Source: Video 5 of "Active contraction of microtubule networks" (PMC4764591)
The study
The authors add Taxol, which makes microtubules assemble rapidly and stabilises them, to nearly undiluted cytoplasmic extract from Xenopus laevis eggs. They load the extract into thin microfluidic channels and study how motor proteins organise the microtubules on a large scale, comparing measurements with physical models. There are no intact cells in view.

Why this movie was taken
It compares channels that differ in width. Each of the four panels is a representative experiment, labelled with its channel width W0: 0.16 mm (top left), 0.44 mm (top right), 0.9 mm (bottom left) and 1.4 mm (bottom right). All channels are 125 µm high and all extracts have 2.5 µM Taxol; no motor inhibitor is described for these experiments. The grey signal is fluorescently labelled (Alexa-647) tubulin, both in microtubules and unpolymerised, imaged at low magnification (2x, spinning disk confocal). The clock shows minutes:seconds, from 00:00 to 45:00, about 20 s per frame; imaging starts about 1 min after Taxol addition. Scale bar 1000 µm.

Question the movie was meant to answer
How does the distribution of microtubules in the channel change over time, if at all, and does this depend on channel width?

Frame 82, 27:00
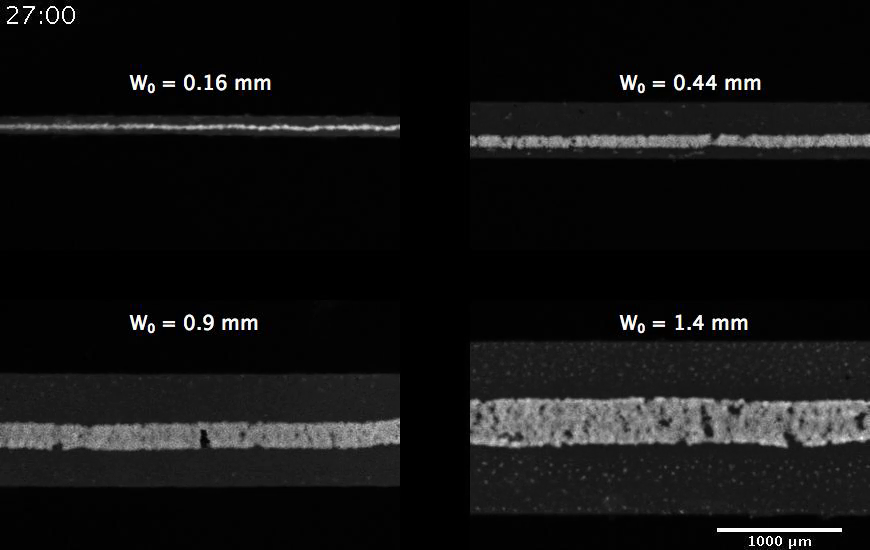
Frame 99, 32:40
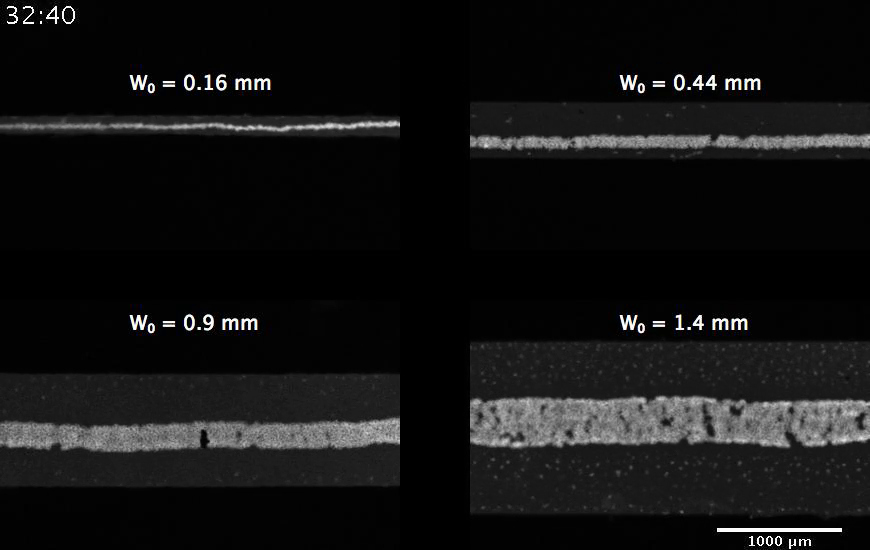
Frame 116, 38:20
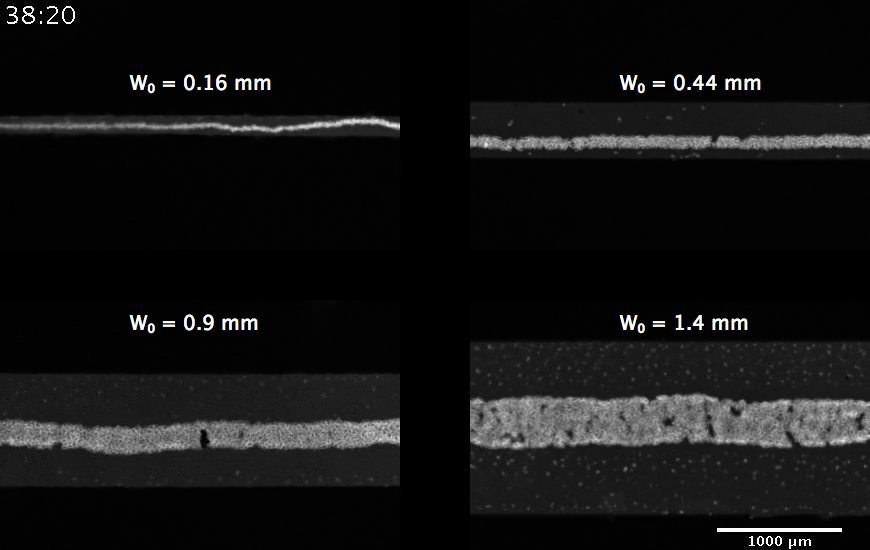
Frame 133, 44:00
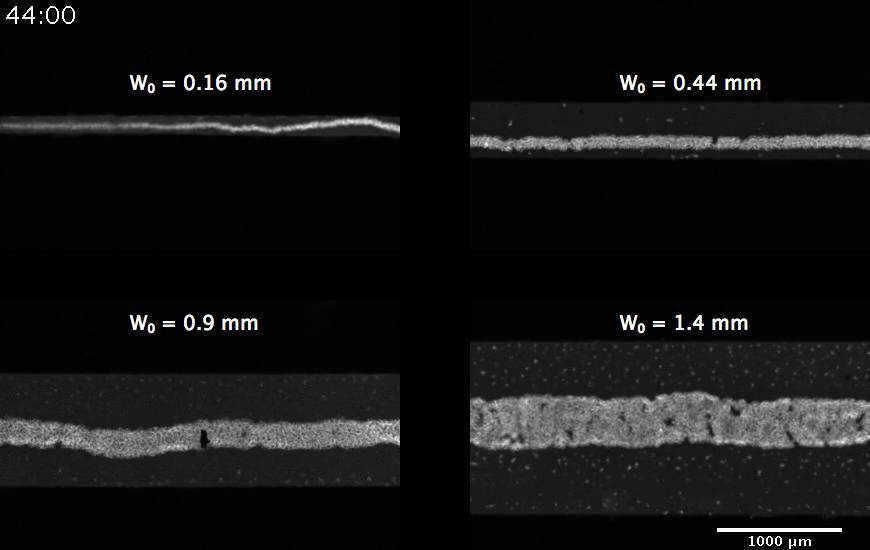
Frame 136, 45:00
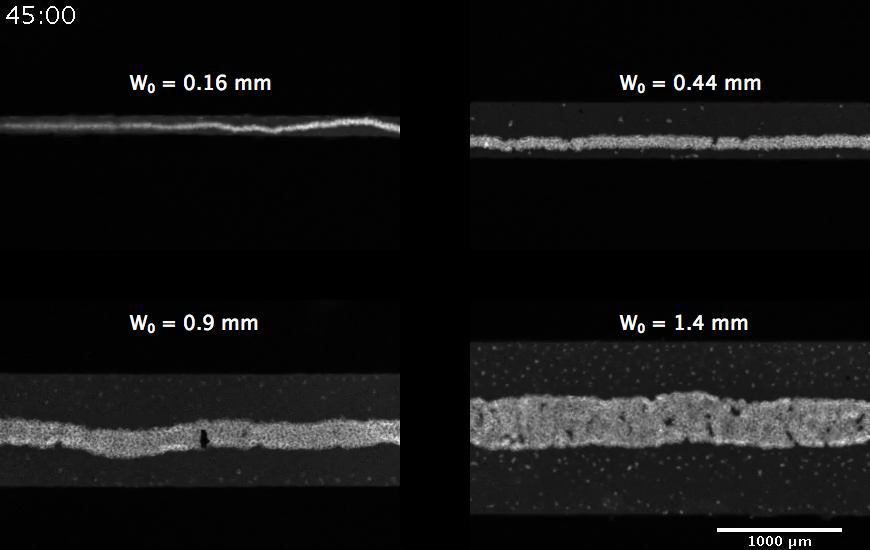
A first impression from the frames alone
The widest network spreads again after its contraction plateau, while its voids close. Frames: after the minimum near 32:40 the width grows by about 7% by 44:00, both edges move slightly outward, and the voids shrink in place. Simple relaxation to a fixed end density predicts a plateau, with no reversal. Inference: motor stress may be fading so that steric repulsion re-expands the network, or slow lengthwise squeezing may push material sideways and shut the gaps. Late microtubule growth from residual tubulin could also swell the network. The narrower networks do not visibly widen, so the cause may depend on size, on the preparation or on end conditions.

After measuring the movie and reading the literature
One contracted microtubule gel slowly spreads again
In the one recording of the widest channel, the motor-contracted microtubule network turns around after about half an hour and spreads by about 8%, becoming dimmer while its dense parts lengthen slightly and the holes between them shrink.

Three things could not be tested: the thickness of the network, a second recording of the same kind, and the effect of adding ATP or an inhibitor late. What follows holds for one recording; Video 3 is a copy of it.

Taxol-stabilised microtubules in frog egg extract are pulled by dynein into a band, and the source paper treats the end as a plateau at fixed density. In this 1.4 mm channel the band is narrowest at about 28-30 min and then widens by 8.2-8.8%, while the channel walls barely move.

The interior moves too. Patches that approached one another across the band by 8.4% later separate by about 8%. The lengthwise change is -0.6 to -0.7% in all 12 tracking settings, far too little for squeezing from the ends. The copy in Video 3 gives less, 4 to 7.6%, so the size of the internal strain is uncertain. Locally the pattern flips. In late contraction void-rich places stretched relative to dense ones. Afterwards void-rich cells shorten in 10 of 10 cases and void-poor cells lengthen in 10 of 12, over two grids of the same recording. Dense material expanding against a nearly fixed length would do this; so would release of lengthwise tension.

The band dims by 6.7%, while total signal (+3.3%) and the fluid (+1.3%) do not fall. That speaks against bleaching and against much new polymer. In Video 4, where a torn band recoils, the band widens but becomes 26% brighter. Against a clean reading, edges soften by 10-13%, and at one threshold voids were already closing during contraction. Sagging in depth at constant density would fit the projected data equally well.

The reader's contrast with narrower channels fails: they widen by 2.7, 3.1 and 21%, the last with 22% more signal. Size dependence is untested.

The paper plots a slight late dip in one representative curve without comment. At most about half of six individual curves turn down and the mean is flat, so this is probably variable between samples.

The cause is open. Channels were sealed and no energy mix is described, but inhibited samples keep contracting or stay contracted for hours, which weakens simple energy loss. In the authors' model repulsion scales with motor number, so losing motors alone would not re-expand the gel. The nearest other paper opened, a kinesin-4 gel, roughens its surface after contraction while interior density stays nearly constant. Replicates with depth stacks would decide first.

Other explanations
1. Lengthwise squeezing: net lengthwise strain only about -0.6% in 12 of 12 settings, brightness falls, void-poor cells lengthen. Contrast: Video 4 gets brighter by 26%. As main cause here about 7%; it likely explains most of the 0.16 mm panel.
2. Flattening or sagging in depth at constant volume density: fits all projected data, including dimming and in-plane spreading. Cannot be excluded. About 25%.
3. Late polymer growth: total signal +3.3% allows a small share; dimming and a fluid signal that does not fall argue against it as main cause. About 5%.
4. Defocus, drift, threshold, bending: walls nearly static, fluid speckles and top wall stay sharp, thresholds agree, interior points separate; edges do soften 10-13%, so a small share of the width gain may be blur or bending. About 3% as whole cause.
5. Bleaching behind the dimming: fluid and total signal do not fall. Unlikely.
6. Release of lengthwise tension: gaps stretched during contraction close as tension drops and dense pieces recoil. Compatible with a check and with the best explanation; not separable here.
7. Size dependence: one recording per width, untested.

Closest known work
PMC4764591 (source, opened): same data; a late dip plotted in one sample's inset, text says plateau.
PMC9835929 (Lemma et al., passages opened), nearest other paper: kinesin-4 microtubule gel contracts, then its surface area rises. Same: contraction followed by a second stage. Differs: surface roughening and cavities, material moves to the surface, interior density nearly constant.
PMC11383436 (Hirokawa et al., passages opened): bleached grids show spreading inside a contracting network and mention long-time relaxation; no overall re-expansion in the passages read.
PMC7082124 (Lenz, passages opened): theory of reversal from contraction to extension in bundles.
Seen in search lists only: PMC5615920, PMC9617906, PMC4764552.
What is left as new: in one recording, a measured reversal of bulk strain with dimming, and a sign flip in which dense parts lengthen and void-rich parts shorten.

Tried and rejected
- Interior tracking in 0.9 and 0.44 mm panels failed: strains of 15-50% contradict edge widths of about 3%; not used.
- My first dense-versus-gap test used overlapping cells and many short tracking steps (+4.2%, p = 0.0002). Rerun with non-overlapping cells and fewer steps: sign holds, size falls to about 2-4% at the longer step, p 0.002-0.004. The earlier figures are withdrawn.
- Tracking step bias: 3-frame steps inflate transverse strain.
- First width script crashed; automatic minimum-width frame spoiled by early frames for 1.4 and 0.9 mm; wall slope in a check sampled wrong rows, redone in a check.
- Video 3 mask widths catch speckles and saturated pixels.
- Fluid speckles showed no clear inward flow that would match swelling.
- Five searches on contraction, re-expansion and ATP loss gave no matching report; titles and abstracts of open papers only.

